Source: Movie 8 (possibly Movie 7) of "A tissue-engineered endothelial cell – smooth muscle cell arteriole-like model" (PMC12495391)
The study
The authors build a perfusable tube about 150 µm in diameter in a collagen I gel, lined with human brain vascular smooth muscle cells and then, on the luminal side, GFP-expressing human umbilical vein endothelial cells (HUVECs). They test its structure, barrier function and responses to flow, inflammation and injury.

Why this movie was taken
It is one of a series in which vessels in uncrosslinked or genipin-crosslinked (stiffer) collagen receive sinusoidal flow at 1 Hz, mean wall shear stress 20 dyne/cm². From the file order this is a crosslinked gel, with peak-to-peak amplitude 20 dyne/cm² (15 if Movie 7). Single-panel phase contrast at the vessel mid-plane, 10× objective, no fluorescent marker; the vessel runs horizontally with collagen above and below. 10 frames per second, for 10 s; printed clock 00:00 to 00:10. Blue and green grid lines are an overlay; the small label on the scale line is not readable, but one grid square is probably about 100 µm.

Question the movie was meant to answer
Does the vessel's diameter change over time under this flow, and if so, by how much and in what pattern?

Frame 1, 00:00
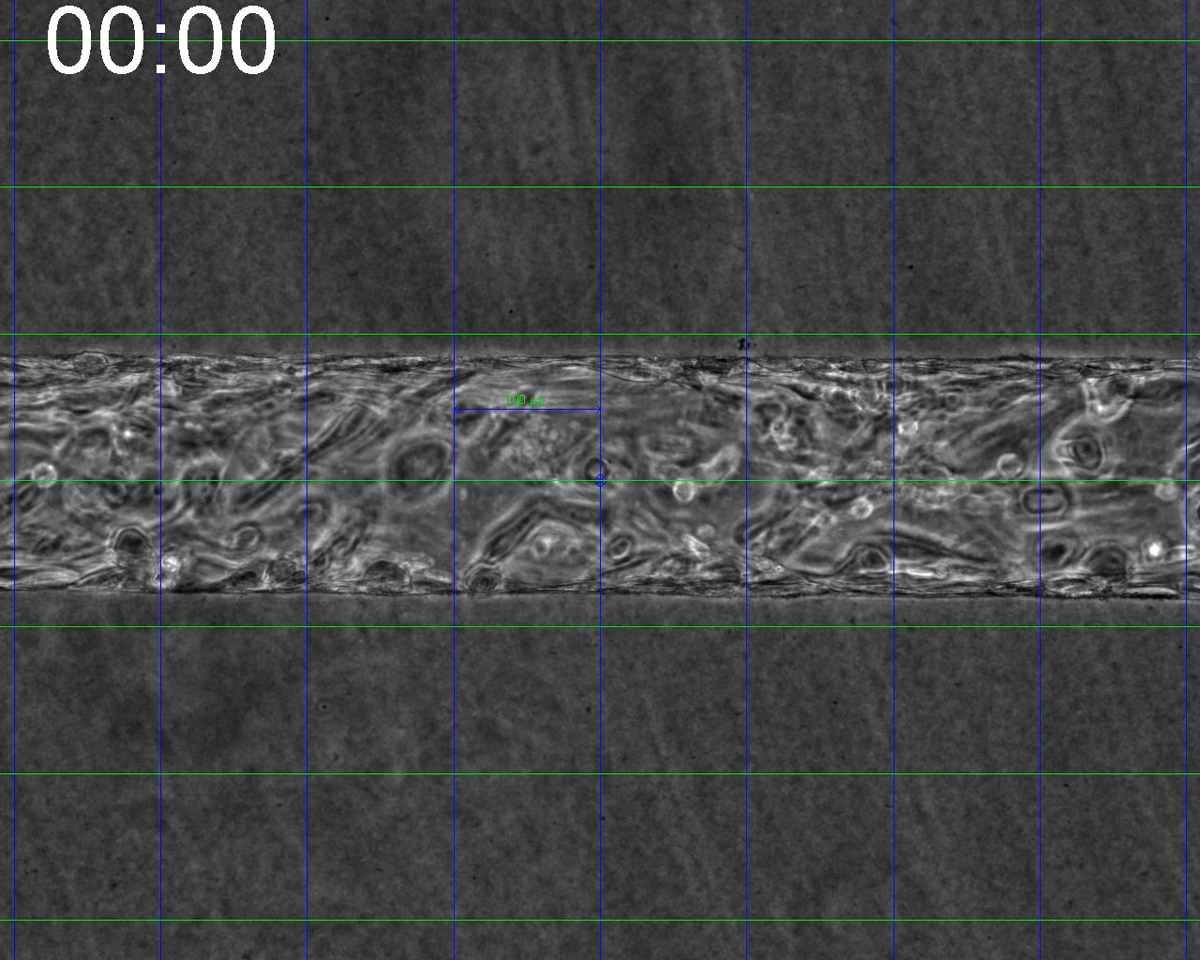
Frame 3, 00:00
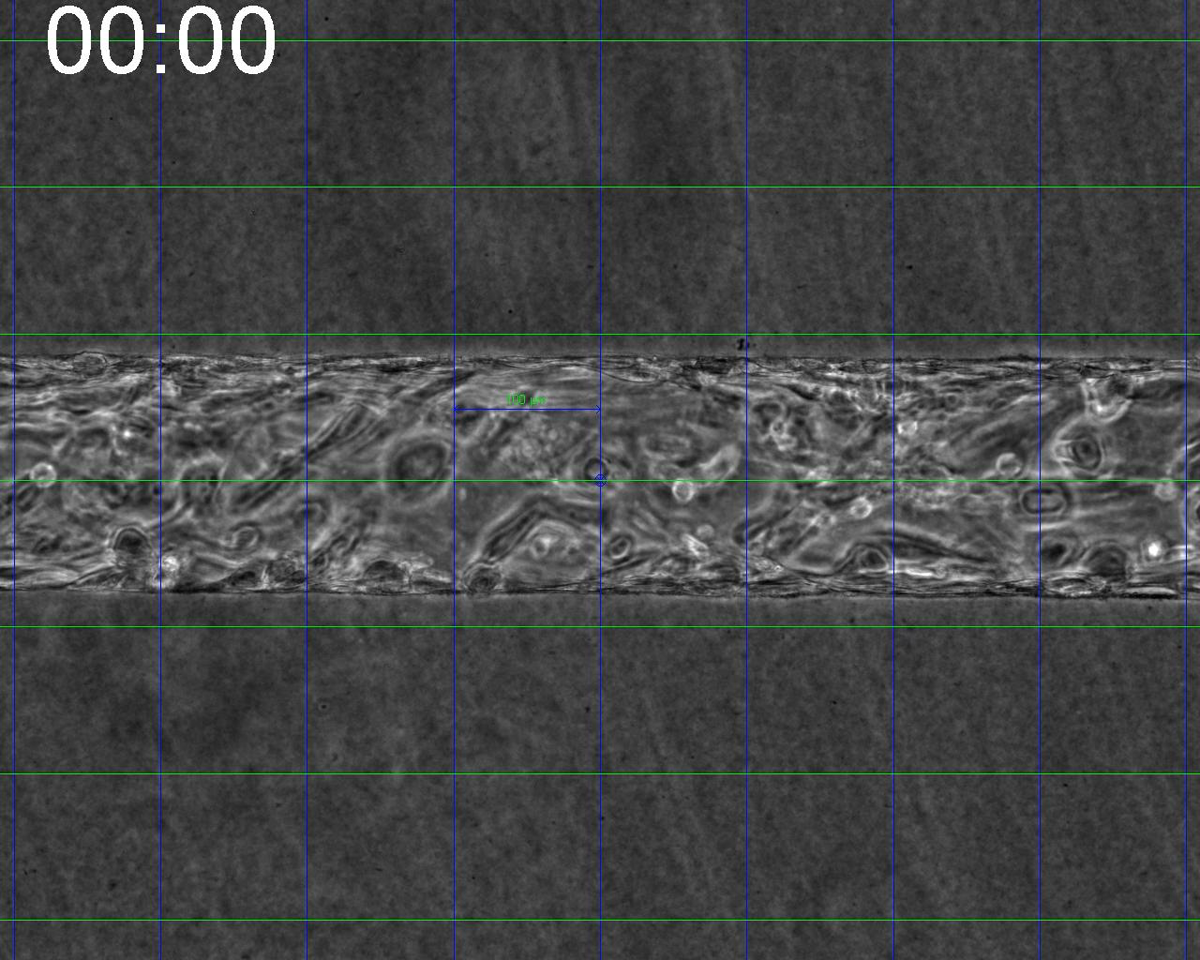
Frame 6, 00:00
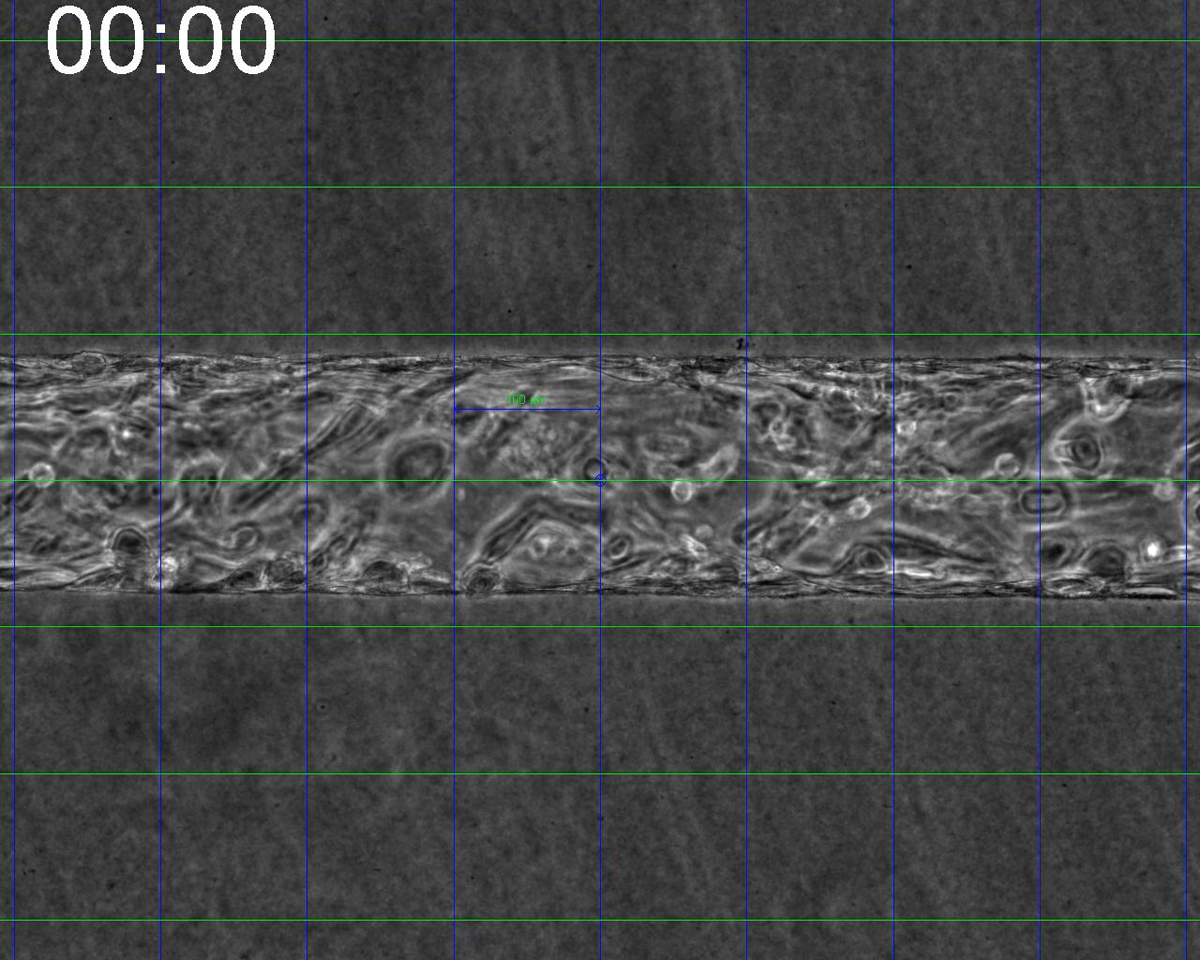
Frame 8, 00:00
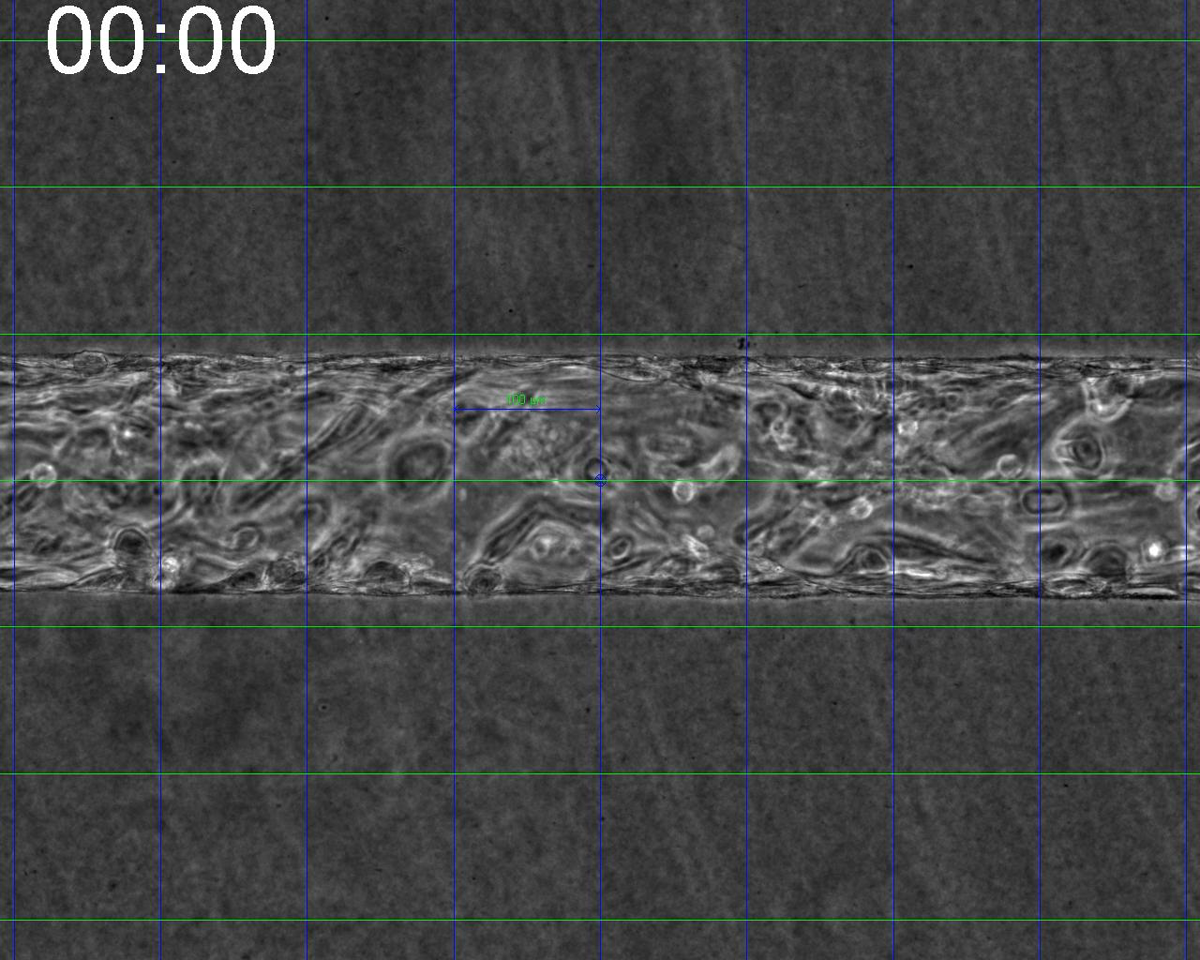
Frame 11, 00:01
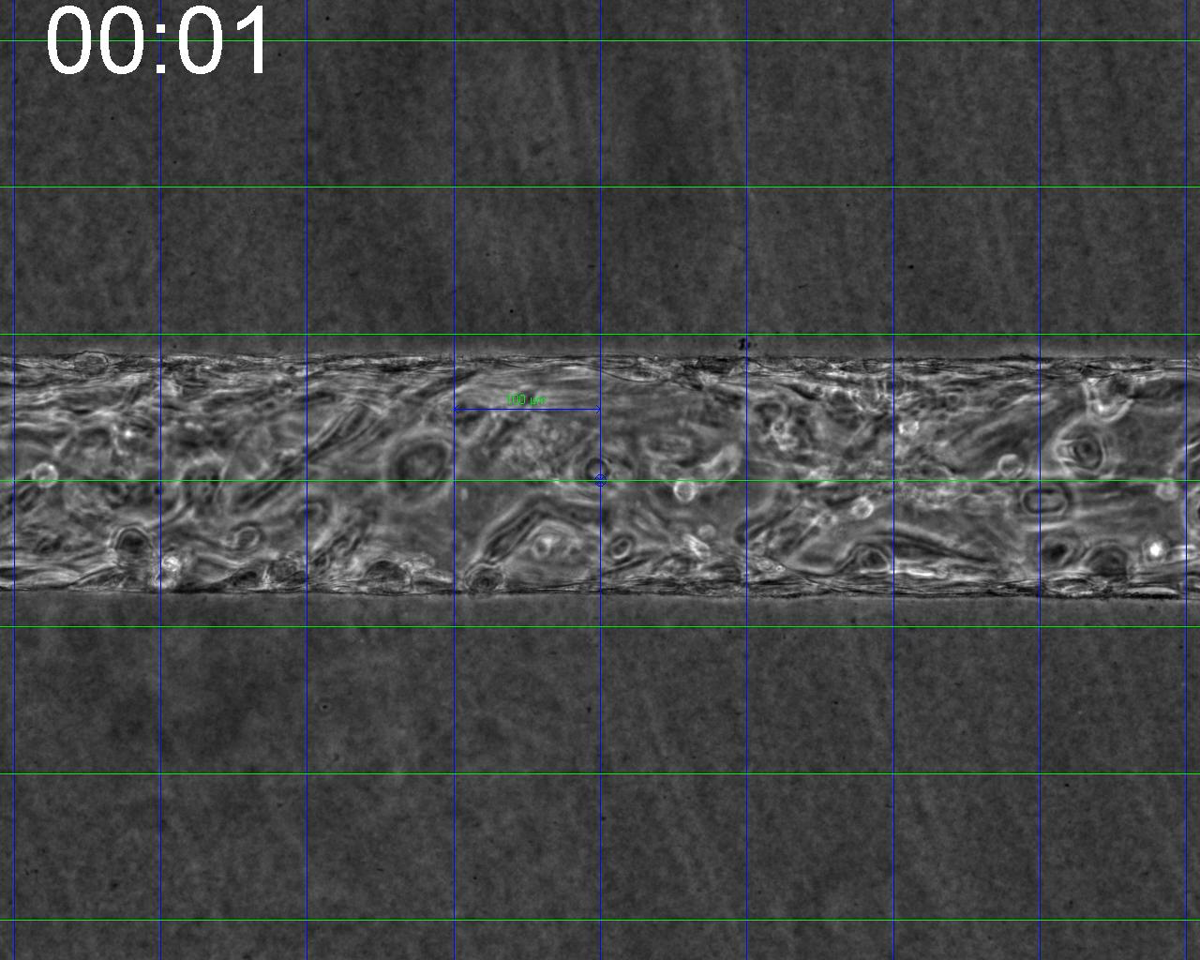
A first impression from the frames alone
Axial sway is close to a quarter cycle out of phase with widening, so wall points probably trace loops. Tracking in the notes shows an axial sway of about 1.4-1.6 µm at 1 Hz that peaks about 0.2 s after the widest diameter. The kymograph supports the rhythm, with a band of lining texture brightening and fading about once per second. A rigid chip shift or a purely elastic response to one pressure would be expected to be in phase or in antiphase. Inference: radial motion reports local pressure, while axial motion may report flow drag, end loads or chip motion with a delay. Because flow direction is unknown, the offset could be a 0.2 s lag or a 0.3 s lead of the opposite extreme. If axial displacement varies along the vessel, cells also feel axial strain out of step with circumferential strain, so the direction of greatest stretch would rotate each cycle. Rotating strain is a stimulus the shear and diameter values do not describe.

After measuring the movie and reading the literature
Tube wall loops, but cells barely stretch lengthwise
In one stiffened-gel arteriole model (4 of 4 movies) the wall slides lengthwise about a fifth of a second after it widens, so points trace small loops; but the slide is nearly uniform, so the average lengthwise stretch is tiny, and in one softer vessel (2 of 2 movies) the delay is much shorter.

The first reader saw that the engineered arteriole slides along its axis out of step with its widening, and proposed that cells feel a stretch whose direction rotates each cycle. The motion is real. A sizeable average axial stretch is not there.

What cannot be tested here comes first. There is no mark known to be on the chip, no pressure or flow trace, no flow direction, and one vessel per condition. The cause stays open.

Tracking 32 patches of lining gives an axial sway of 0.71 µm amplitude and a diameter change of 0.63 µm, both at 1 Hz. Rightward sway trails the widest diameter by 79 degrees, or 0.22 s; the walls move as mirror images and trace open ellipses. A synthetic movie returned the correct sizes and phases.

The lag is 79-81 degrees in 4 of 4 crosslinked movies, with sway and widening growing together. All show one vessel, so this is repetition, not replication. In 2 of 2 uncrosslinked movies, apparently one vessel, sway is larger but lags by only 11 and 14 degrees.

Uniform sliding stretches nothing. Over 0.7 mm the mean axial strain is 0.015%, against 0.43% around the circumference, within 34 degrees of widening. The method recovers an injected 0.1% and returns zero for none. In Movie 4 the values are 0.09% and 7.4%. So rotating stretch is not supported at vessel scale. Three results speak the other way: neighbouring patches show apparent strain of median 0.05% and maximum 0.14%, in the soft vessel the small axial strain lies 52 and 112 degrees from widening, and sway phase drifts several degrees along the vessel. Cell-scale strain is bounded, not excluded.

My best account, an inference, is that the collagen block slides passively under pulsatile end pressure and drag, with its own delay. Whole-chip sway is the main rival. Against it, an out-of-focus blob in Movie 4 stays still while the gel moves, and coarse texture in the main movie moves less than fine texture. But these may be optical background, and strong specks in the crosslinked gel move nearly as much as the wall.

The paper plots diameter only; Fig. 4 and the passages read do not mention axial motion. Axial motion comparable to diameter change, with phase offsets, is described in arteries, models and phantoms. What is left as new is the setting and a stiff-soft contrast seen in one vessel each.

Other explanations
1. Whole-chip or stage sway from the pulsing tubing (about 30%). For: in the crosslinked movies the motion is under 1 µm, nearly uniform along the vessel and into the gel, and scales with the drive. Against: cross-axis bulk motion only 0.015 px, coarse features that move much less, static blob in Movie 4. Not excluded; a mixture is possible.

2. Rotating biaxial stretch of cells, as first proposed (about 3% as a sizeable effect on average strain; about 10% locally). Against: mean axial strain is 3.5% of hoop and within 34 deg of it; 0.09% against 7.4% in Movie 4. For: unresolved local values of median 0.05%, maximum 0.14%, and axial strain out of phase with widening in the soft vessel (52 and 112 deg), although very small.

3. Tracking or timing artefact (under 3%). Against: synthetic controls recover amplitude and phase; other movies give 11-14 deg, though with a different tracker (template matching).

4. Active smooth-muscle contraction (under 3%). Against: locked to the 1 Hz drive; the paper did no functional contraction assay and calls the stiffness dependence a stretch/recoil response.

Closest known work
Nearest: PMC10277212 (opened at passages): phantoms and models; axial motion is of the same magnitude as diameter change in vivo, and it cites models and straight phantoms with a phase difference between diameter and longitudinal motion. Same: passive pressure-driven axial sway with a phase offset. Differs: centimetre-scale phantoms, taper and friction.

PMC5186790 (opened): carotid longitudinal motion against diameter change; phase in the heartbeat band correlates with arterial stiffness. Same: roughly 1 Hz, stiffness-related phase. Differs: human artery in vivo.

PMC4962076 (opened at passages): carotid longitudinal motion linked to blood velocity and heart rotation; equal in size to radial expansion. Differs: in vivo.

PMC12412620 (opened at passages): pulsatile alginate channels; no axial motion phase in the passages read.

PMC4492743 (not opened, abstract): phase between wall shear and circumferential strain affects endothelial genes. Related stimulus only.

PMC10237315 (not opened, abstract): modelled wall strain in an engineered vessel on a chip.

Left as new: the setting (a collagen-gel arteriole model about 150 µm wide) and the stiff/soft contrast in phase, from one vessel each.

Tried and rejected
First tracking of Movie 4 by small-shift least squares failed because motion exceeds 15 px; template matching with a 26 px search clipped at the limit and was redone with 50 px. A check stopped on a formatting error and a check returned nothing. The first test of the static dark blob in the crosslinked movies was contaminated by grid lines, which the repeat revealed; the masked version replaced it. Lower axial amplitude in the far gel of the main movie is not accepted as gel shear: amplitude depends on texture scale, so static background biases it. In Movie 1 the automatic lower wall row was misplaced, so its diameter amplitude is not used, only its phase.

